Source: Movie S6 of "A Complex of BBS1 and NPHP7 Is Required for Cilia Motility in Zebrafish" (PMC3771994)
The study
The authors inject one-cell zebrafish embryos with morpholinos (antisense oligonucleotides that reduce a gene's expression) against bbs1, nphp7.2 or both, and examine the embryos, their pronephros (embryonic kidney) and their cilia.

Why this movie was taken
It is one of a set filmed along the pronephric tubule in control and knockdown embryos. This one shows the cloaca area of a live bbs1 morphant (0.5 mM morpholino, co-injected with p53 morpholino) at about 55 hours post-fertilization. The line is Tg(βact:Arl13b-GFP), in which GFP labels cilia in various organs; the single channel is shown in grey, bright = GFP. The embryo is in agarose and treated with BDM to remove interfering signal from blood flow. Single panel, live confocal imaging, 25× objective, 30 frames per second, replayed in real time; 60 frames would be about 2 s. No clock is printed. Scale bar 10 µm. Orientation is not stated.

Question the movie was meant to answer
Do the cilia in the cloaca area of this embryo move, and if so, how?

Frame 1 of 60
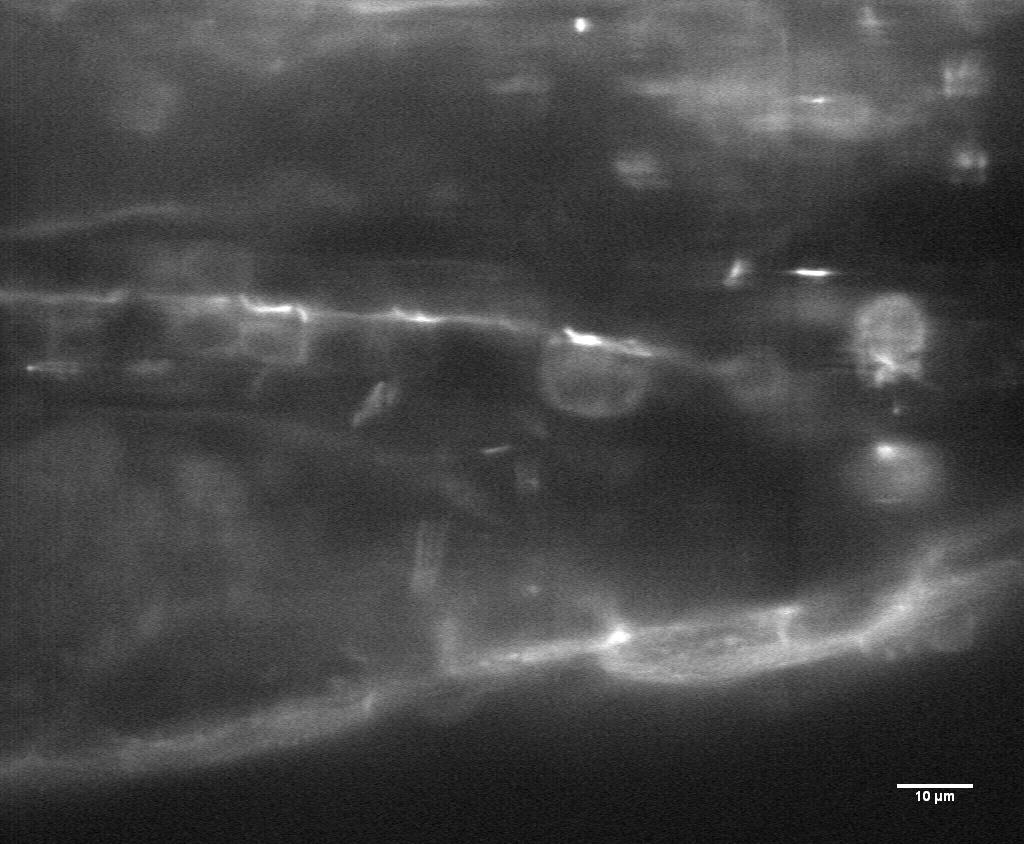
The terminal pronephros carries urine to the cloaca, where the ducts open to the outside. In zebrafish pronephros generally, cilia of the 9+2 type lie along the axis of the duct lumen and beat toward this outlet [PMC1781496]. Arl13b, a small GTPase of the ciliary membrane, carries the GFP here, so cilia should stand out from the fainter signal in cell bodies. Bbs1 belongs to the BBSome, which sorts membrane proteins into and out of cilia. The recording asks whether cilia still move when Bbs1 is reduced. The p53 morpholino limits off-target cell death, and BDM inhibits myosin to quiet the heart, whereas cilia run on dynein.

Cilia are present in this embryo: strong GFP segments, roughly 5 to 12 µm long, lie along a thin line that is probably the apical, lumen-facing surface of the duct, with faintly labelled, rounded or boxy cells against it. Shorter rods elsewhere may be cilia of other cells, and the continuous layer at the body edge is probably skin. The paired or striped look of some rods could come from beating during the scan, or from several cilia side by side. One frame cannot separate these, and without a control it cannot show whether ciliary length or number is altered.

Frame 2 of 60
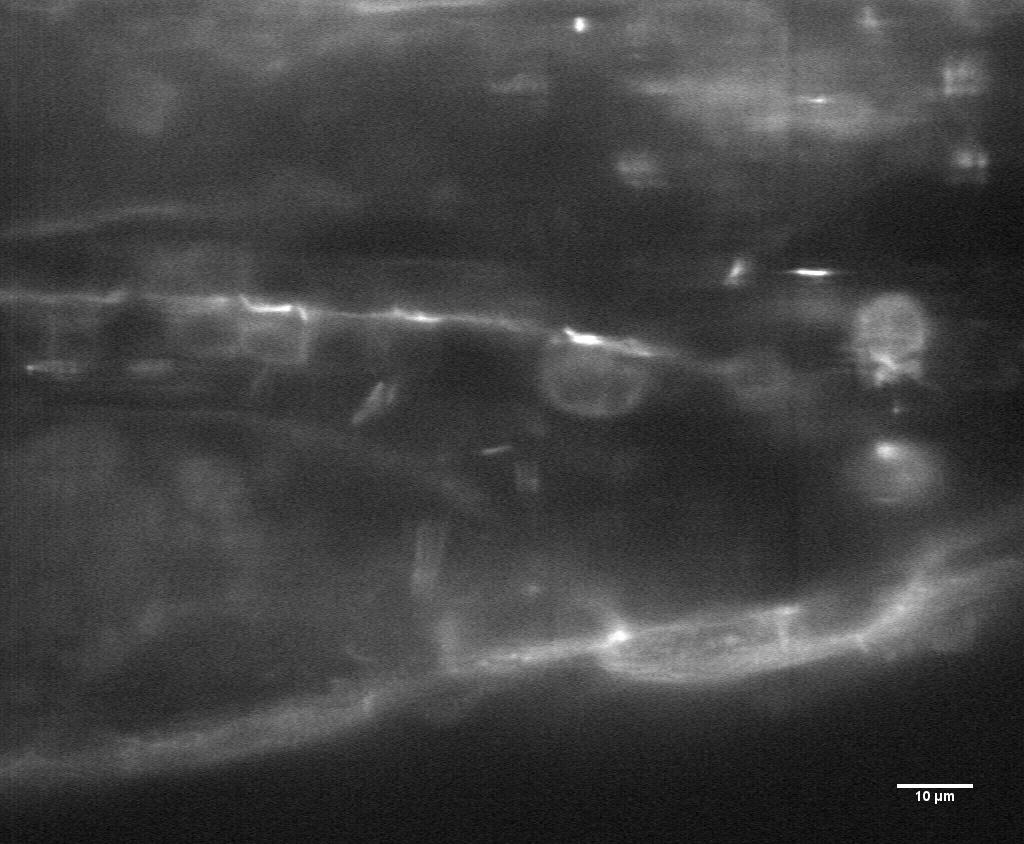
Over this one interval, about 33 ms, the brightest cilia along the presumed duct surface make no stroke. The Arl13b-GFP segments keep their bends, including the kinked one above the boxy cells and the one against the rounded cell. Cilia and duct cells shift together, by less than 0.1 µm and away from the body edge, so the tissue carries the cilia rather than the cilia moving within it.

The contrast with healthy cilia is already clear. In the same study's control embryos, cilia in the cloaca area change shape and position from one frame to the next. If motile pronephric cilia beat at roughly 20 Hz, one frame would span about two-thirds of a beat. The unchanged shapes here therefore suggest immobile cilia, but a beat close to 30 Hz could return to the same phase. The fainter paired or striped rods keep their stripes too, which fits neighbouring still cilia, though one interval cannot rule out a rapid beat blurred between its turning points.

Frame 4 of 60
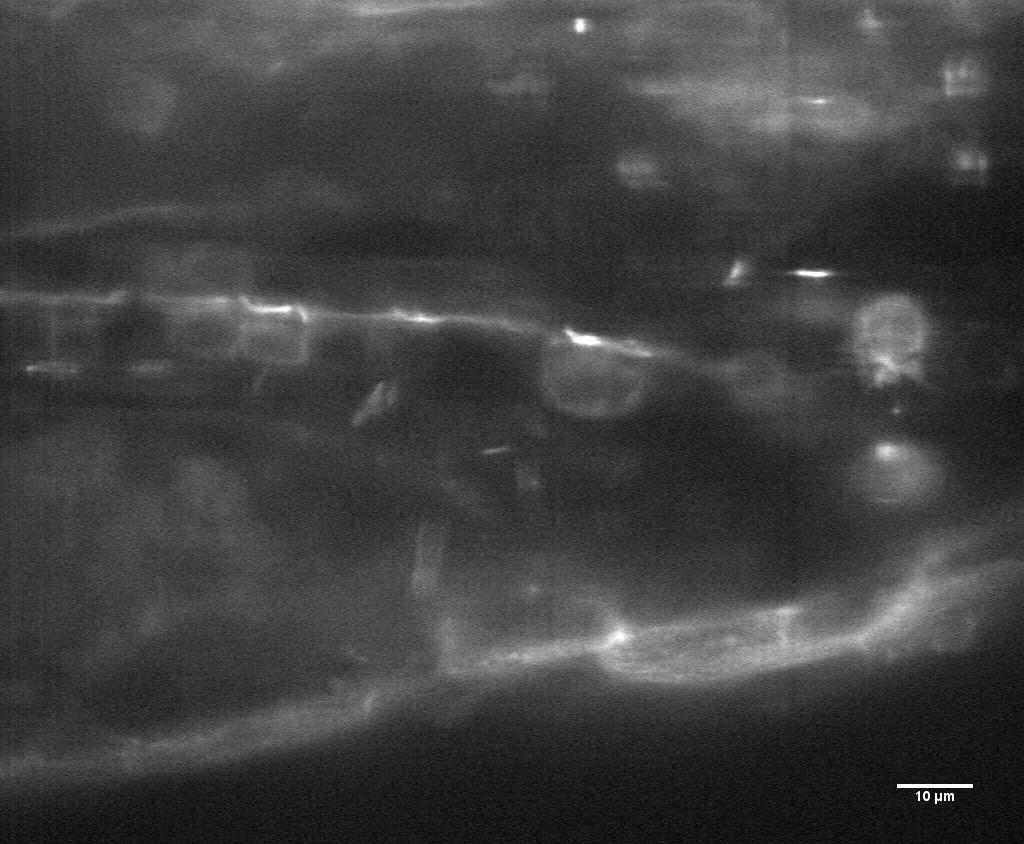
The bright cilia on the presumed duct surface remain without a stroke over another 67 ms or so. The kinked cilium above the boxy cells and the one against the rounded cell keep their bends and sharp outlines. Cilia, rods and duct cells together shift by about 0.1 µm toward the body edge, a passive ride on moving tissue.

This strengthens the case for immobility. A 20 Hz beat would advance about two-thirds of a cycle per frame and reach three different phases across these frames, yet one shape persists. A beat near 30 Hz could still repeat its phase, but would probably smear the cilium if exposure fills much of the frame. The faint striped rods also repeat the same stripes in each frame, which favours side-by-side still cilia over a beat.

If the bright cilia are truly still, their dynein motors may be inactive or their axonemes faulty. A non-motile type is less likely, because cilia in the cloaca area of the same study's control embryos beat. Linking the stillness to Bbs1 loss still rests on comparing embryos, since this movie contains only one.

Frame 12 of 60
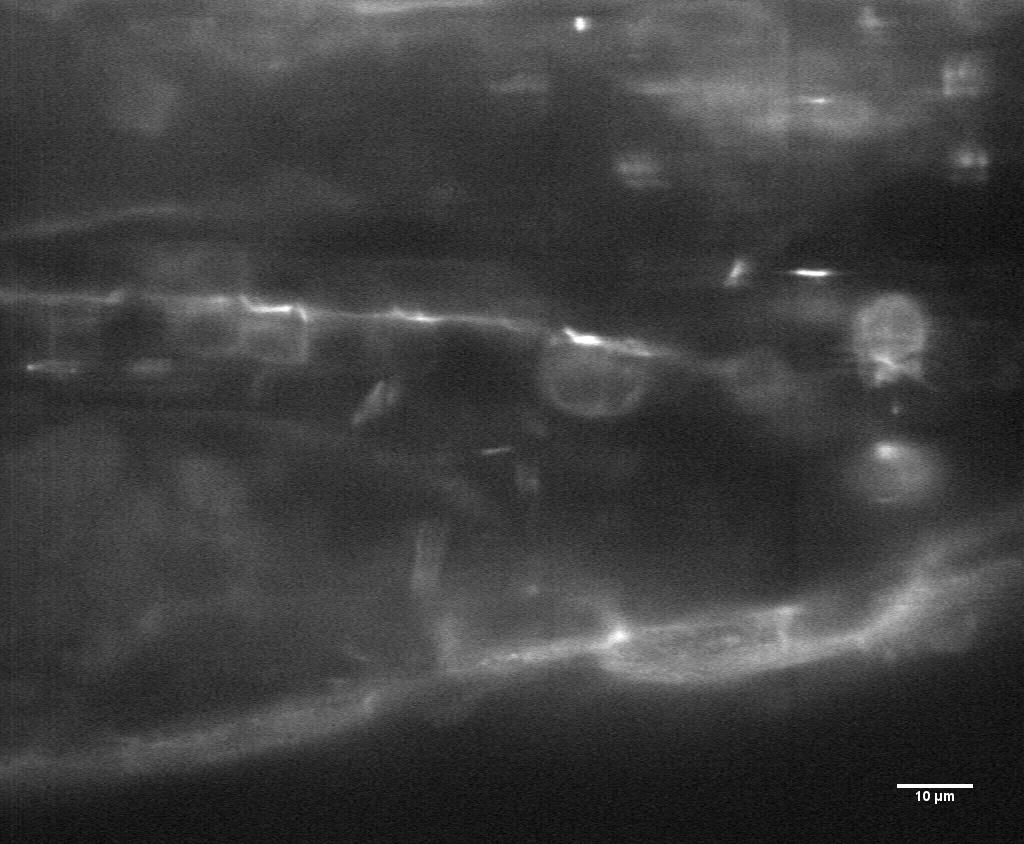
The tissue near the cloaca makes a small surge in this interval: duct cells and the cilia on them move together toward the body edge, peak about 70 ms after frame 4, and slide back more slowly, a travel of about 0.15 µm. Some residual circulation or heart pulse is a possible source, since BDM may not stop every contraction, but one surge cannot identify it.

The sharply outlined cilia show no beat of their own on top of this. The cilium above the boxy cells keeps its kink, and the one against the rounded cell keeps its bend and taper. Strokes of about 4 Hz or more would have completed a cycle here, so sluggish beating at such rates now looks unlikely. A beat hidden by the frame rate would have to stay very near 30 Hz, or a multiple of it, in several cilia at once, which is improbable. The fainter striped rods also hold their outlines, as side-by-side still cilia would.

If the sharp cilia are truly immobile, they add no active propulsion to duct fluid here, though these frames do not show the flow itself.

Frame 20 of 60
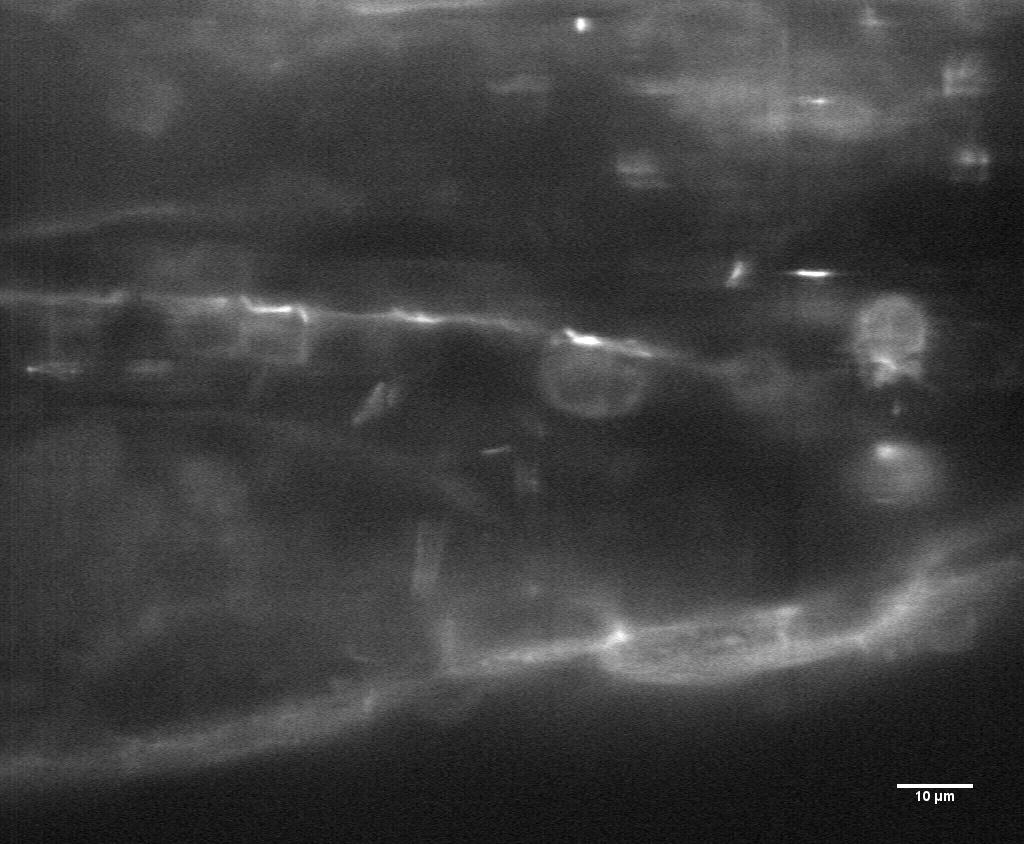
A second surge passes through the tissue, again toward the body edge, peaking about 0.37 s after the first. That interval is about 160 per minute, in the range reported for the zebrafish heart, 137 beats per minute at 48 hours and 171 at 72 hours [PMC13262856]. A weak heartbeat or vessel pulse that BDM did not abolish is therefore probable, although vibration of the mount could also shake the embryo.

The sharply outlined cilia ride this surge and generate no stroke of their own. The kinked cilium above the boxy cells and the tapered one against the rounded cell keep their bends and stay fixed to the cells beneath them, so intermittent beating would need pauses longer than the roughly 0.6 s seen so far.

The fainter striped cilia below the boxy cells keep the same stripes and outline as at frame 12, and the strands at the base of the round cell nearest the body edge's upturn only ride with their cell. Nothing here suggests that some of these cilia beat while others are still.

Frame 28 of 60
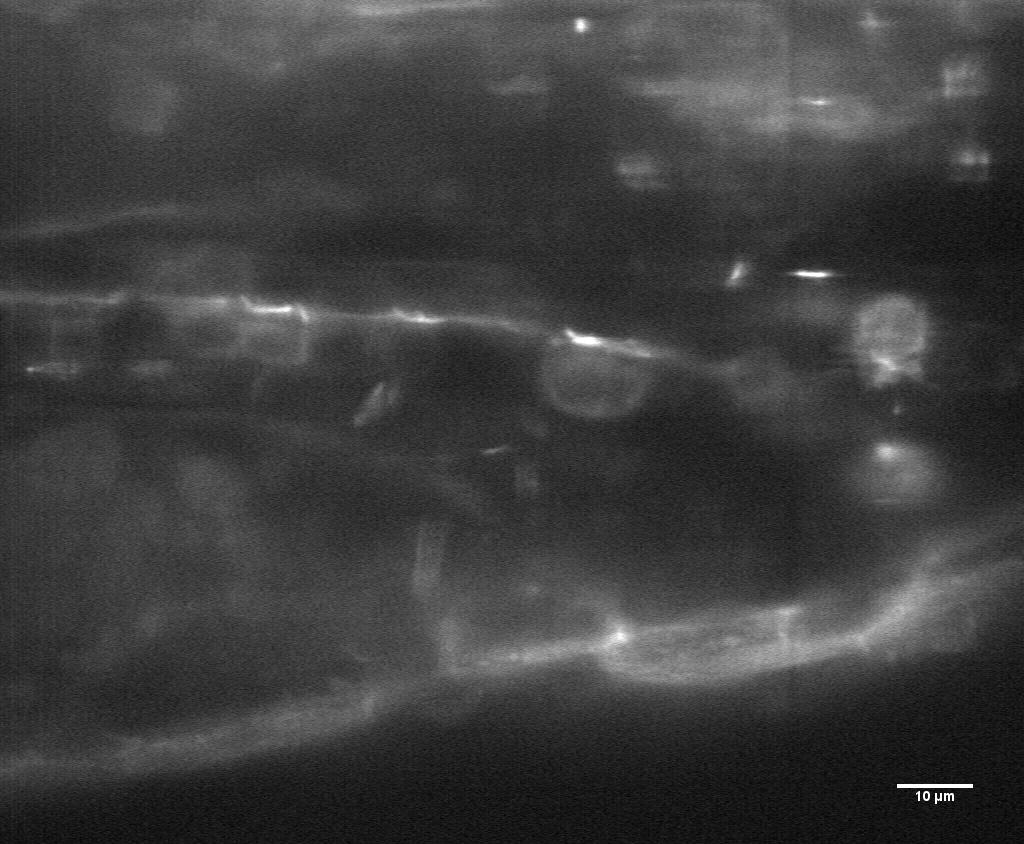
The sharply outlined cilia on the presumed duct surface remain without a stroke through about 0.9 s of recording, while a third tissue surge begins to carry them toward the body edge. The surge is uneven: the duct moves about twice as far as the skin at the body edge, and tissue farther from the skin moves more still. So the embryo is being deformed or tilted slightly rather than the whole image shaking, which fits a pulse from deeper tissue.

The kinked cilium above the boxy cells and the tapered one against the rounded cell keep their bends throughout. Any beating in bouts would now need rests of nearly a second. Their lie along the duct is not abnormal in itself, since pronephric cilia normally project along the lumen axis [PMC1781496]. Their fixed bends probably reflect contact with the epithelium or a narrow lumen, rather than a stage of a stroke.

The striped cilium below the boxy cells and the strands at the base of the round cell near the body edge's upturn hold their shape, and nothing here shows them beating.

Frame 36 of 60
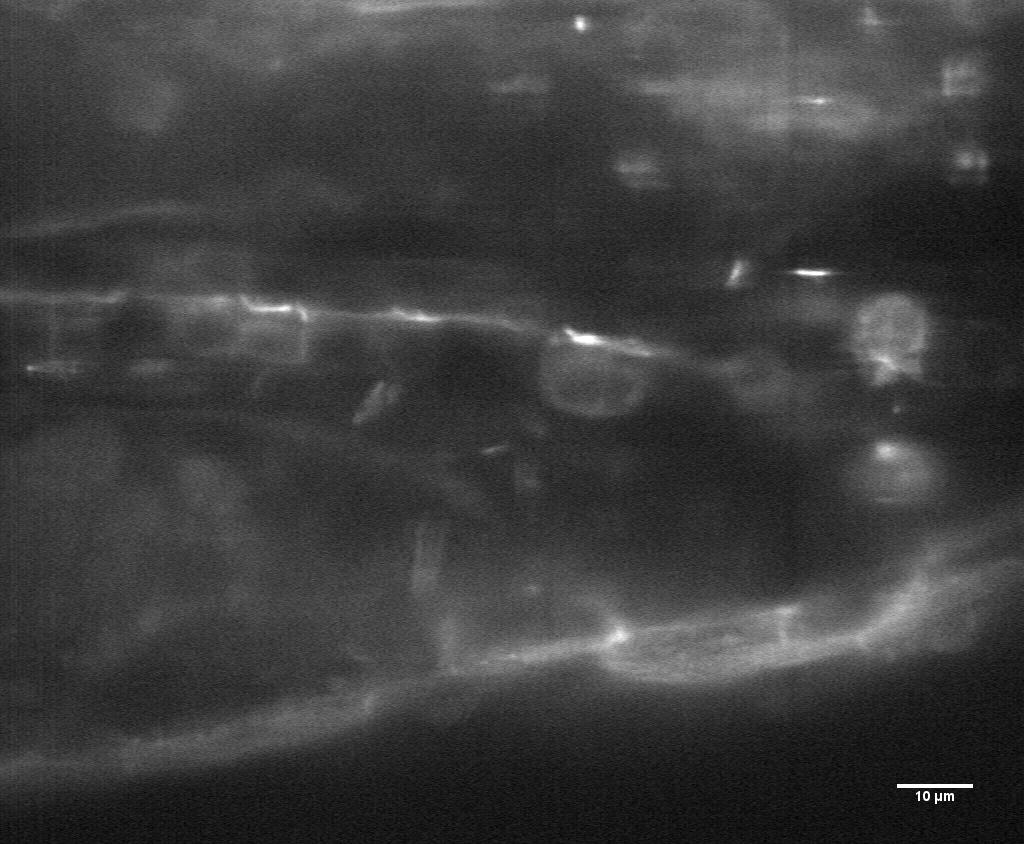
The tissue relaxes from its third surge, and the cilia on the presumed duct surface slide back with it, away from the body edge, through about 1.2 s of recording. This passive ride is the only motion they show. The kinked cilium above the boxy cells and the tapered one against the rounded cell neither beat nor sway relative to the cells beneath them, to within about 0.02 µm. A limp, free cilium would probably be nudged by neighbouring strokes or stirred fluid, so these are either held against the epithelium or sit in fluid that is not being stirred strongly.

The fainter cilia also hold. The rod below the boxy cells keeps its parallel stripes at fixed spacing, and the strands at the base of the round cell near the body edge's upturn keep their shape, so side-by-side still cilia are the better reading. One short, sharp rod between the duct and the body edge differs: its visible length has fallen gradually from about 3.4 to 2.6 µm, one end fading while the other stays put. It is probably tilting slowly out of focus, since disassembly would be much slower, and this is not a beat.

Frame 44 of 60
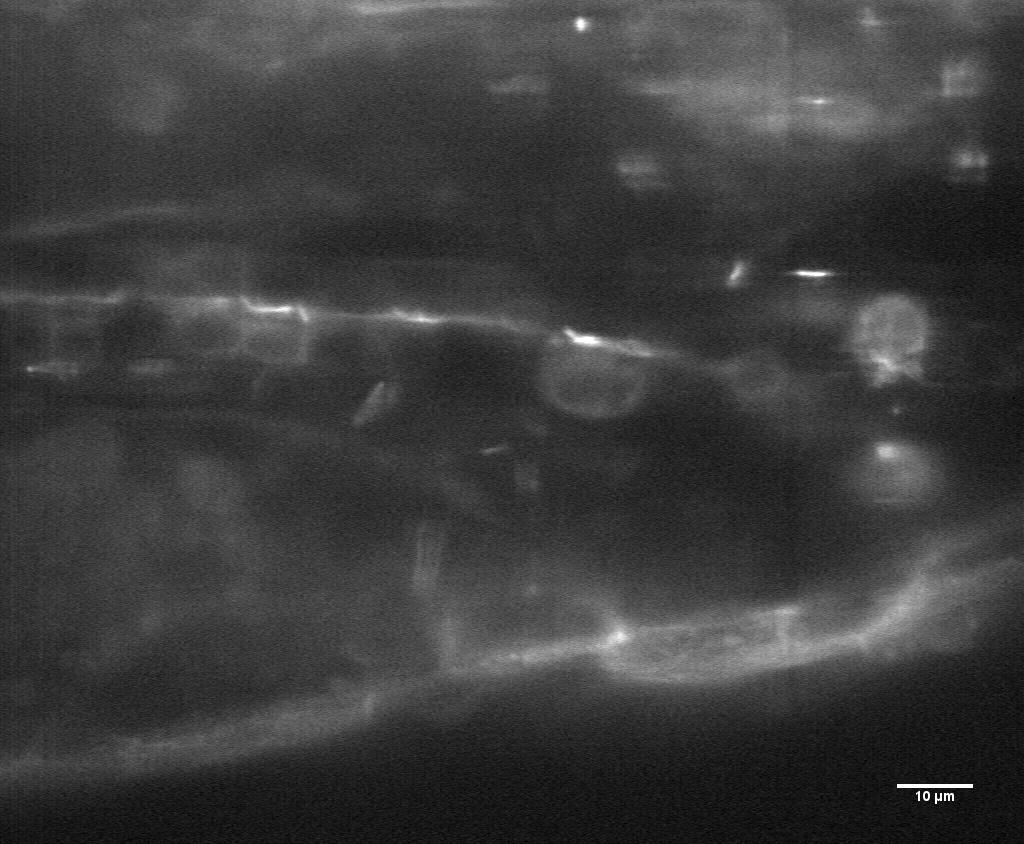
The cilia on the presumed duct surface make no stroke through about 1.4 s of recording, although a fourth tissue surge carries them toward the body edge and part of the way back. The kinked cilium above the boxy cells and the tapered one against the rounded cell keep their bends, with no twitch in between.

These cilia have nevertheless assembled and hold concentrated Arl13b-GFP, so the knockdown of Bbs1 in this embryo has not prevented the reporter from entering them. Since cilia in the cloaca area of the same study's control embryos beat, the fault probably lies in the axoneme, its dynein motors or their regulation rather than in a failure to build a cilium. How a membrane-sorting complex such as the BBSome would affect these is not shown here.

The fainter striped cilia keep their footprints, and the strands at the base of the round cell near the body edge's upturn move only with their cell, so nothing marks them as beating.

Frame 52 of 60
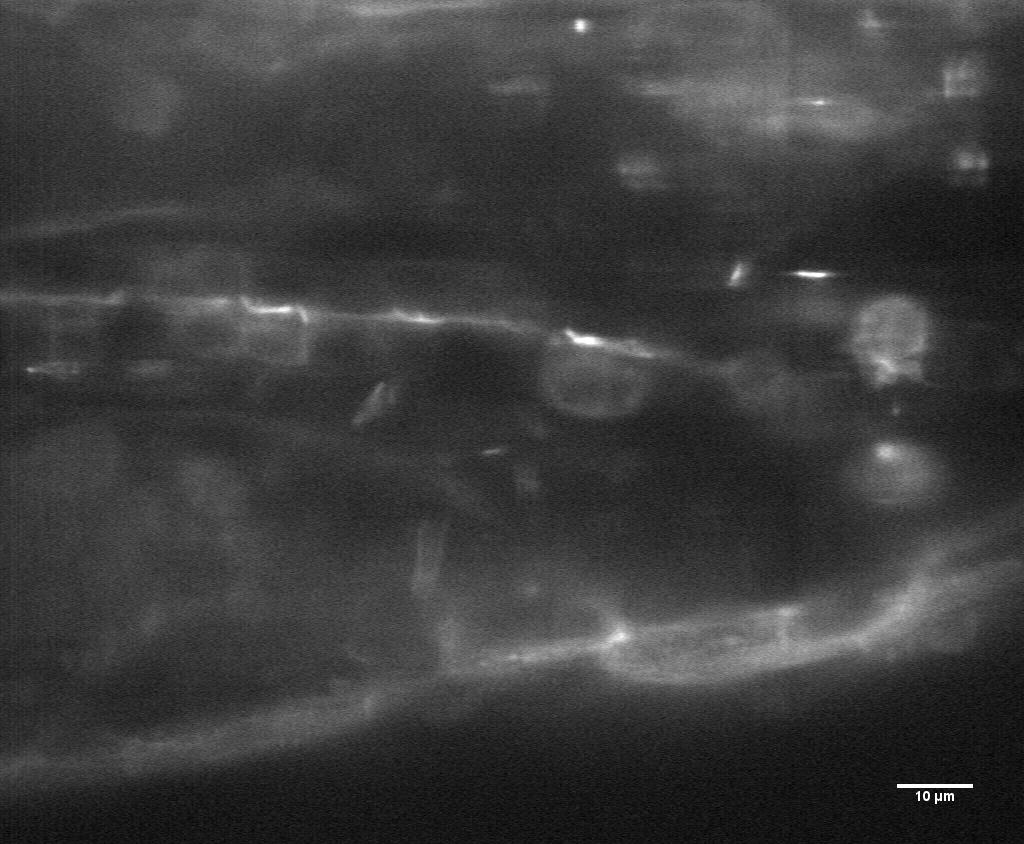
The cilia on the presumed duct surface still show no beating through about 1.7 s of recording, as the tissue falls back and then makes a fifth surge toward the body edge. The kinked cilium above the boxy cells and the tapered one against the rounded cell keep their bends, as does the cell beneath it its outline. The surges keep a steady interval of about 0.38 s, as a heart pulse would.

The fainter cilia between the duct and the body edge keep their stripes, taper and position, so they also look still, and motility does not visibly differ among the cilia of this embryo.

BDM has known off-target effects, but it is a less likely cause of the stillness if the study's other embryos were treated alike: cilia in the cloaca area beat in controls and in an embryo given a lower bbs1 morpholino dose (0.2 mM). That comparison favours a dose-dependent effect of the knockdown, though it sets single embryos against each other.

